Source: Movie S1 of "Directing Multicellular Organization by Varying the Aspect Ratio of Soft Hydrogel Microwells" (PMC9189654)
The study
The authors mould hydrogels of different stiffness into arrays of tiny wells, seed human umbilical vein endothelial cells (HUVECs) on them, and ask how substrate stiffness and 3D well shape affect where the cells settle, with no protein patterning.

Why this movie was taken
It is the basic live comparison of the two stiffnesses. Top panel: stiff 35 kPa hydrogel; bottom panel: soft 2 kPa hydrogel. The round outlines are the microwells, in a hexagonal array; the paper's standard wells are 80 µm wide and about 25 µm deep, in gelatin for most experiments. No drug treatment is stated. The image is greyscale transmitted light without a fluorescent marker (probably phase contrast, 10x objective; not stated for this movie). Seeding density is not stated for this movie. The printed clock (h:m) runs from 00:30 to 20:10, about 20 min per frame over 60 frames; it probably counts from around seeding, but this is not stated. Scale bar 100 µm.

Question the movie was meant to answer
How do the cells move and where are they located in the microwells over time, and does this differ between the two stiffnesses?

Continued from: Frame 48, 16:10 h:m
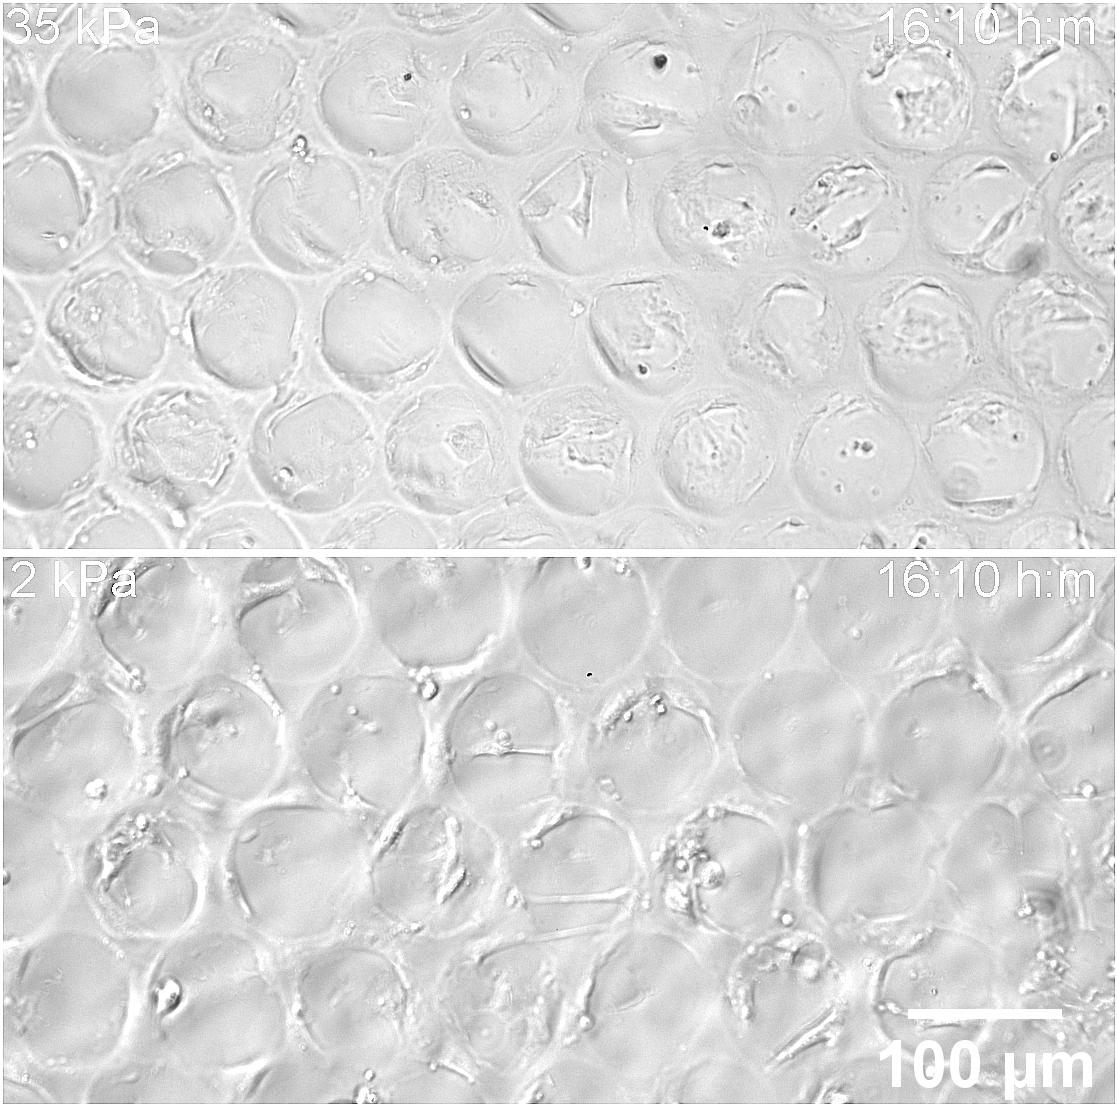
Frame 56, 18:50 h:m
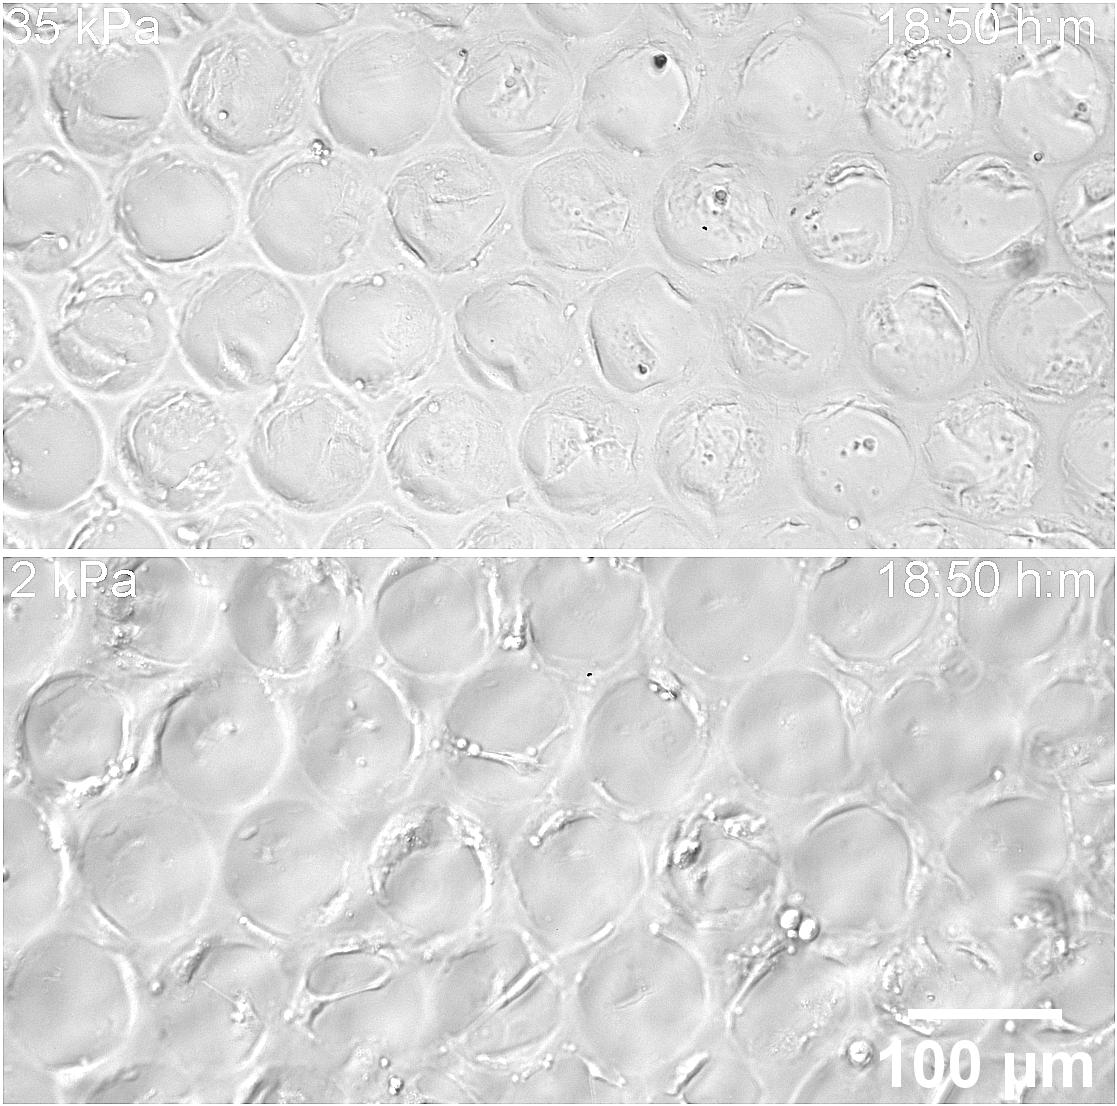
On 2 kPa, division and migration keep redistributing the endothelial cells, but they still tend to return to walls and ridges. A bright, round cell on one ridge at 17:10 became two bodies by 17:30 and had flattened by 17:50, most likely mitosis. A granular cell spread in the adjoining well meanwhile cleared the centre, leaving a thick arc along the wall by 18:30, possibly joined by the daughters. Nearby, a ring vanished by 16:30 as compact bodies appeared on the ridge beside its well, then respread. A round cell at a well wall became a pair at 16:30, and one on another ridge, single at 18:10 and 18:30, is now a pair, so it has probably just divided. The two small round bodies, at a well centre until about 17:00, were taken up beside a spreading cell, rode on its strand and now lie where it meets the wall: passive transport by a neighbour. Bridging persists: processes cross lower wells, and one pair of edges frames an oval gap.

On 35 kPa, a cell rounded within a well at 16:50 and 17:10 and had flattened by 17:30. Cells refill several previously clear floors while others empty, one wall arc giving way to a broad, granular spread. Clearing there is thus reversible, with no steady shift to ridges.

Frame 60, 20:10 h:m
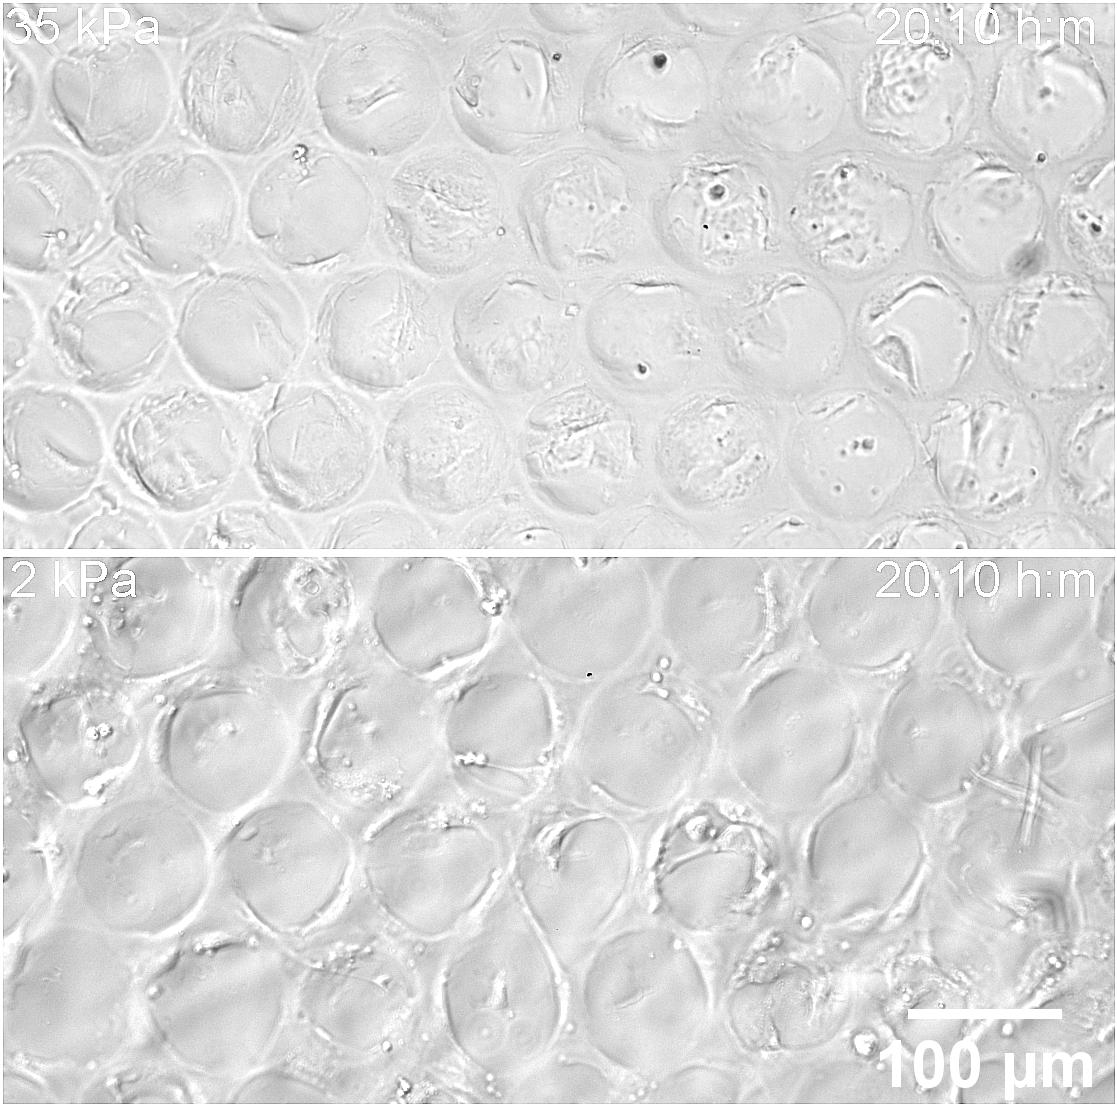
On 2 kPa, the endothelial cells end the recording mostly on walls and ridges, and their pull may be reshaping the soft well walls reversibly. One well's thick crescent thinned into straight-sided bands by 19:10; as these dispersed, its outline rounded again by 20:10. Nearby, a bridge bent and became a long ridge band, leaving the well below pointed. This fits elastic deformation of the rim under actomyosin tension. Marks on the well floors do not shift relative to one another, however, so any deformation is confined to the rims, where cell edges confuse the outline. The oval gap was lost by 19:30, so that bridge was brief too. The bright ridge pair flattened by 19:10, supporting recent division. Some wells still hold cells, one of them a crowded ring. The rigid crossing rods that appeared late may be fibres rather than processes.

On 35 kPa, one well's spread cells gathered into a wall crescent while neighbouring floors filled. Movement is thus vigorous on both gels, but net rim residence is evident only on the soft one; thin ridge cells on 35 kPa could be missed.

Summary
Endothelial cells settle by balancing integrin adhesion against actomyosin pull; from other work, HUVEC sheets exert higher traction stress on stiff gels but deform soft ones more [PMC6890669]. At 00:30, cells on 35 kPa were already thin and spread within wells, whereas most on 2 kPa sat compact near the well centres, probably gathered there by gravity. On 2 kPa, they lengthened and strung across wells by 02:50, then formed arcs and near-complete rings along the walls by 05:30. They increasingly occupied the ridges from about 08:10, and by 10:50 tapered bodies and processes followed the rims of several wells. Moving cell material was found on about 95% of soft-well floors in the first two hours, a third at 08:30–10:10 and just under half thereafter. Probable divisions were visible from about 03:00 on 2 kPa and 04:30 on 35 kPa. On 35 kPa, cells moved just as persistently and formed strands and wall arcs, but roughly 70–80% of floors stayed active throughout. Tension guiding cells to soft rims is my inference; contact between neighbours could also drive it, and no force or adhesion was measured.

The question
The movie answers this largely. Cells move throughout on both gels, but their location diverges. On 2 kPa they shift from well centres (00:30) to walls (05:30) and then ridges (10:50), and mostly stay there at 16:10 and 20:10, with reversible returns to the wells. The ridge zone's share of visible movement rises from about 12% to 30%, nearly all of it by 10:00, then levels off. On 35 kPa that share stays near 16%, and cells remain largely within wells, moving between floor, wall arcs and strands. The cause is not shown. There is one field per stiffness, no cell counts or tracks, and unequal focus. Very thin cells are hard to see, especially on 35 kPa ridges; seeding density could differ, and the soft wells lie about 6 µm further apart.

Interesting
1. Soft wells seem to change outline where cells line their rims, by a few micrometres and reversibly: one narrowed at 14:30 and was round by 15:30, and another is pointed beneath a ridge band at 20:10. Marks on the floors stay put, so only the rim would be yielding. Cells may deform their own niche and so create tracks for neighbours. Tentative, because cell edges overlie the rim. Test with beads in the gel, and blebbistatin or cell removal.

2. Cells probably divide on ridges as well as in wells, on both gels. On 2 kPa, round ridge or rim cells became pairs at 06:30, 12:30, 14:10, 15:30, 17:30 and 18:50, and others did so within wells or on walls. Some daughters appear to re-enter wells, so division may reset position. Fairly sure of division, less of lineage. Test with labelled nuclei, lineage tracking and a proliferation block.

3. Most wall-spanning bridges lasted only hours on 2 kPa, and strands also came and went on 35 kPa. Bridging may be how a cell compares anchors before moving to one, or simply failed adhesion. Contact may decide the outcome: one long-resident soft-well cell left for the ridge at 11:50, after a neighbour reached it, and the authors describe lone cells at very low density as staying in their wells until they meet others. Tentative. Test with density series, cadherin block and 3D imaging of actin and paxillin.

